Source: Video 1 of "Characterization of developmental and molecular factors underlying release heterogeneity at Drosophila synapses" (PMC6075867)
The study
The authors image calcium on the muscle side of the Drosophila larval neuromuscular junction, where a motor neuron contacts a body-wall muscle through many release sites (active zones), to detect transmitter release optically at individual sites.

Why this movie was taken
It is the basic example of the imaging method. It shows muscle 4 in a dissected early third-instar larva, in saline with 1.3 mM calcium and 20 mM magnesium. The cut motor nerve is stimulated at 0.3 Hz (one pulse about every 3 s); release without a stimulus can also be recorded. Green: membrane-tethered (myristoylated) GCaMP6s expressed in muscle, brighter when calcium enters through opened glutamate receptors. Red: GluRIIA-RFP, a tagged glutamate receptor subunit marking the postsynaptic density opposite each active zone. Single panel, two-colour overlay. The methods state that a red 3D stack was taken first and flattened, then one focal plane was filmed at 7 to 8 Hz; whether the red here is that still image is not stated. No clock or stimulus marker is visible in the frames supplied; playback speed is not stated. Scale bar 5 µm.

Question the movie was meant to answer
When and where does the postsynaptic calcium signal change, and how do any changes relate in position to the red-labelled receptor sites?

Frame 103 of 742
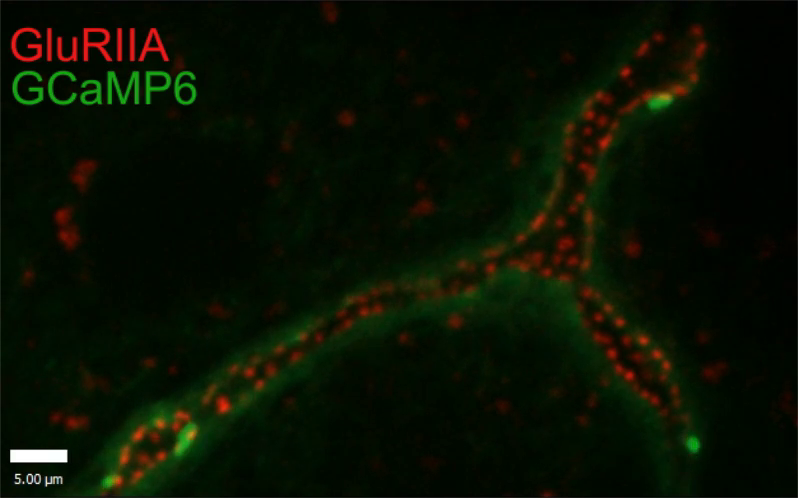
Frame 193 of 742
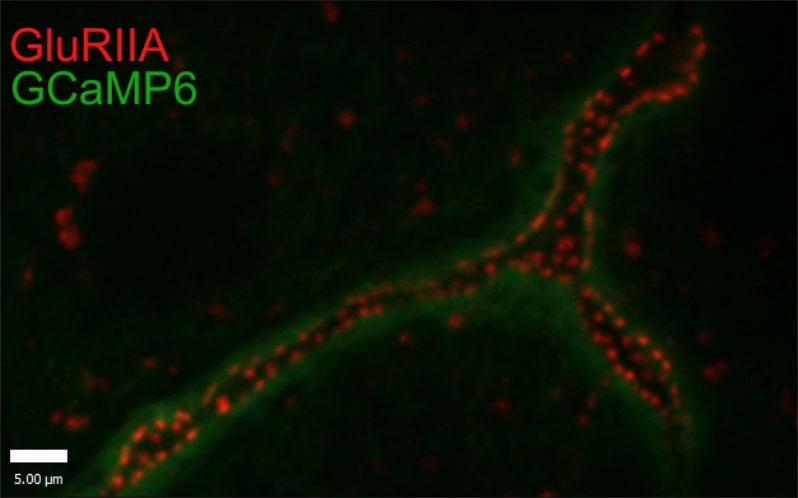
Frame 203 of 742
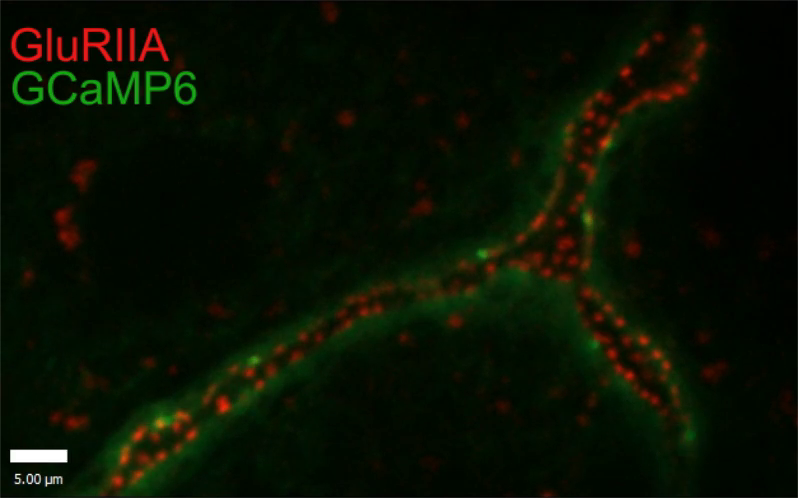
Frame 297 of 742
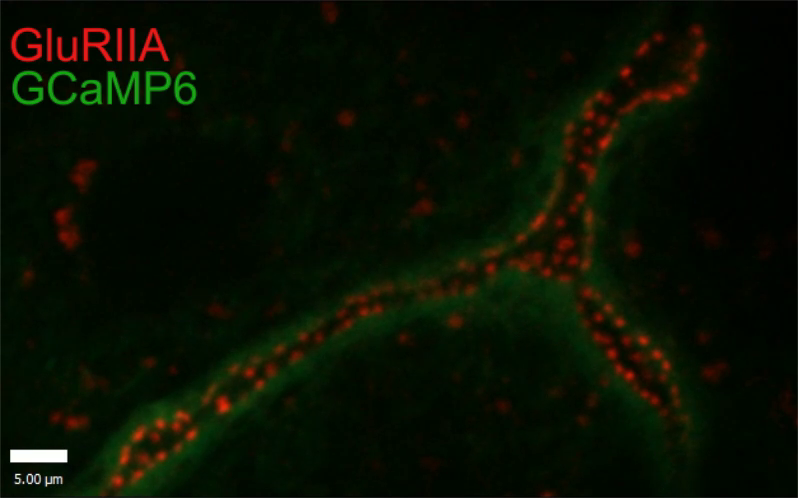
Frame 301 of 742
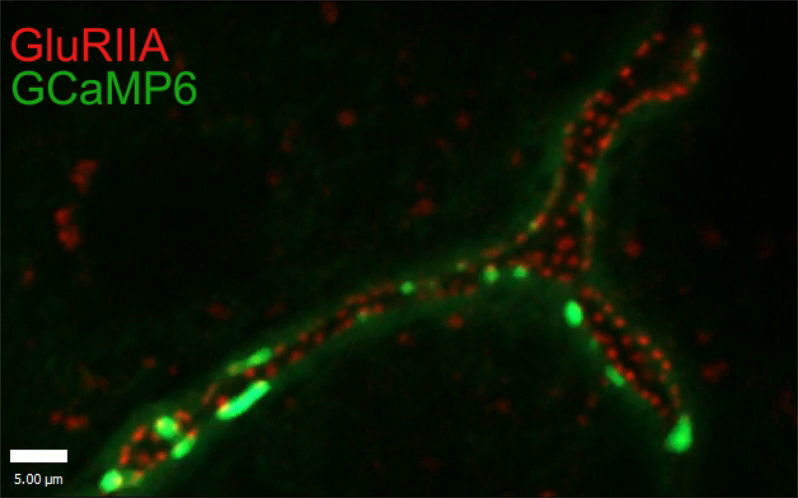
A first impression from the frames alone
The lower tip holds at least two separate calcium sources with no bright receptor punctum. The notes treat the lower tip as one region that answers every volley. On the contact sheets, the spot at 103-106 sits about 2.8 µm from the spot at 399-402. The 695-698 spot returns to the 399 position almost exactly, and the 301 signal lies between the two. So at least two places respond, and one recurs about 300 frames later. The 399/695 place gives a strong, long-lasting signal, yet no clear GluRIIA punctum appears when it fades. Possible causes (inference): receptor patches outside the flattened stack or filmed focal plane, a newly formed extension, a GluRIIB-rich or GluRIIA-poor site, or a second axon's terminal overlapping the tip. If the receptor patch is truly poor in GluRIIA, it would be an exception to the expected link between GluRIIA abundance and release.

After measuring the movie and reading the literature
Several release sites flash beyond the bright receptors
At the far end of one nerve branch, at least three separate spots of muscle light up with calcium where the receptor label is very faint but not absent; the branch seems to carry on past its bright part, and why the label is faint there cannot be settled from the movie.

A fly motor terminal releases transmitter from many separate sites, and each release makes a brief calcium flash in the muscle beneath. The first reader saw the far end of one branch flash at more than one place, with no bright receptor spot there. In this single terminal the pixels bear that out.

Ten tip flashes were detected in seven episodes. Lateral ones sit near x = 688-692 px and a medial one near 662 px, about 2.5-2.7 µm apart; the two clear medial episodes agree within 0.1 µm. Image shifts reach only about 2 px. In frame 95 both spots are lit together, with two more farther out. There are thus at least three sources, not two neat clusters: flashes at 301 and 583 lie between and look like blends. Frame 399 is a lone, brief event, probably spontaneous; of the two clear medial episodes only 687 is strong and long.

The receptor label is faint rather than missing. At 9 of 9 measurable tip flashes, red is below that at every one of 109 flashes elsewhere. Yet with a low threshold, all 10 lie within 0.9 µm of some red peak, as do 103 of 111 others. The peak beside the medial site shows only in early frames or long averages. Nor are tip flashes generally strong: 5 of 9 are weaker than the non-tip median, though 687 ranks at the 98th percentile.

The simplest reading is that the branch continues. Resting green keeps two walls around a darker core to the frame edge, and 8 of 10 flashes lie within 0.45 µm of a wall. What stays untested is why the receptors look dim. A tilt out of the imaged depth would explain the fading wall contrast, but the faint red spots near the flashes are no blurrier than bright ones elsewhere, which speaks against plain defocus. Young or genuinely GluRIIA-dim patches are nearly as likely, although the paper finds new sites weak. An overlapping Is axon lacks visible support. The receptor stack and GluRIIB, Bruchpilot and axon labels would decide; none is supplied.

Figure 1A shows this terminal, but its crop stops at the tip. Release maps of other muscle 4 terminals show only assigned sites. GluRIIA and release correlate loosely (r = 0.56), so one dim active site is no contradiction. Imperfect matching of flashes to sites is familiar. This is mainly a caution about site assignment at branch ends.

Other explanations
(1) Young or truly GluRIIA-dim patches on the outgrowing end, same geometry. For: unblurred dim red; red below every non-tip flash site; Fig 9F-G shows dim new PSDs. Against: new sites are reported weak (Pr 0.035 vs 0.14), while medial-site signal rises in 95, 399, 583 and 687 (95 and 583 may include neighbours), and 687 is very bright. About 40%.
(2) Type Is terminal overlapping the tip. For: larger Is quanta (established knowledge) would give bright flashes. Against: rails continue from the same branch; 5 of 9 tip flashes are below median amplitude. No Is label. About 10%.
(3) GluRIIB-rich site specifically, apart from (1): untestable here, about 5%.
(4) One source displaced by image shift: excluded by simultaneous spots in 95 and by 2 px shifts against 28 px separation.
(5) Codec, display or noise artefact: very unlikely for the main sources, given Gaussian profiles and recurrence within 0.1 µm. Saturation does distort amplitudes and merge neighbours.

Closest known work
Nearest: PMC6075867 (source, opened). Same: same NMJ, many independent sites per branch, recurring sites, loose GluRIIA-Pr relation. Left as new: only the note that one branch end has at least three flashing places where red is lower than at any other flash in this movie.
PMC8752601 (opened, passages): super-resolution quantal mapping; overlapping flashes separated by Gaussian mixtures; about 85% matching of release sites to STORM active zones after a 257 nm offset correction. Same: blends and imperfect matching. Differs: STORM active-zone labels, not live GluRIIA; the passages read do not treat branch ends.
PMC9846329 (opened, passages): review restating the GluRIIA-Pr correlation.
PMC12641814 and PMC10030884: abstracts only.

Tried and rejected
Shift as the cause: red steps at 395 (0.25 px), 533 and 733 (2.15 px) and green drift are far too small.
Frame 399 as residue of a volley: other volley sites rise by a median of 3 counts against 1.6 on the arbor generally.
Still or live red: red before and after the 533 shift correlates at 0.995 and varies less than green; compression leaves it unresolved.
Red blur at the tip, expected from simple defocus: not found.
All flashes on the rails: not so, 8 of 10.
All tip flashes bright: not so, 5 of 9 below the median.
Frame-by-frame red windows gave weaker support than averaged red: with threshold 10 the medial site was 1.9-2.2 µm from a peak; the nearby peak emerges only in early frames and long averages.
Video 3 flash distances discarded as unreliable; puncta counts kept (85 in the opening frame, 41 in later frames).
Amplitude against local red off the tip: Spearman 0.24, p = 0.010, n = 109.
A check failed for memory; rerun as a check.

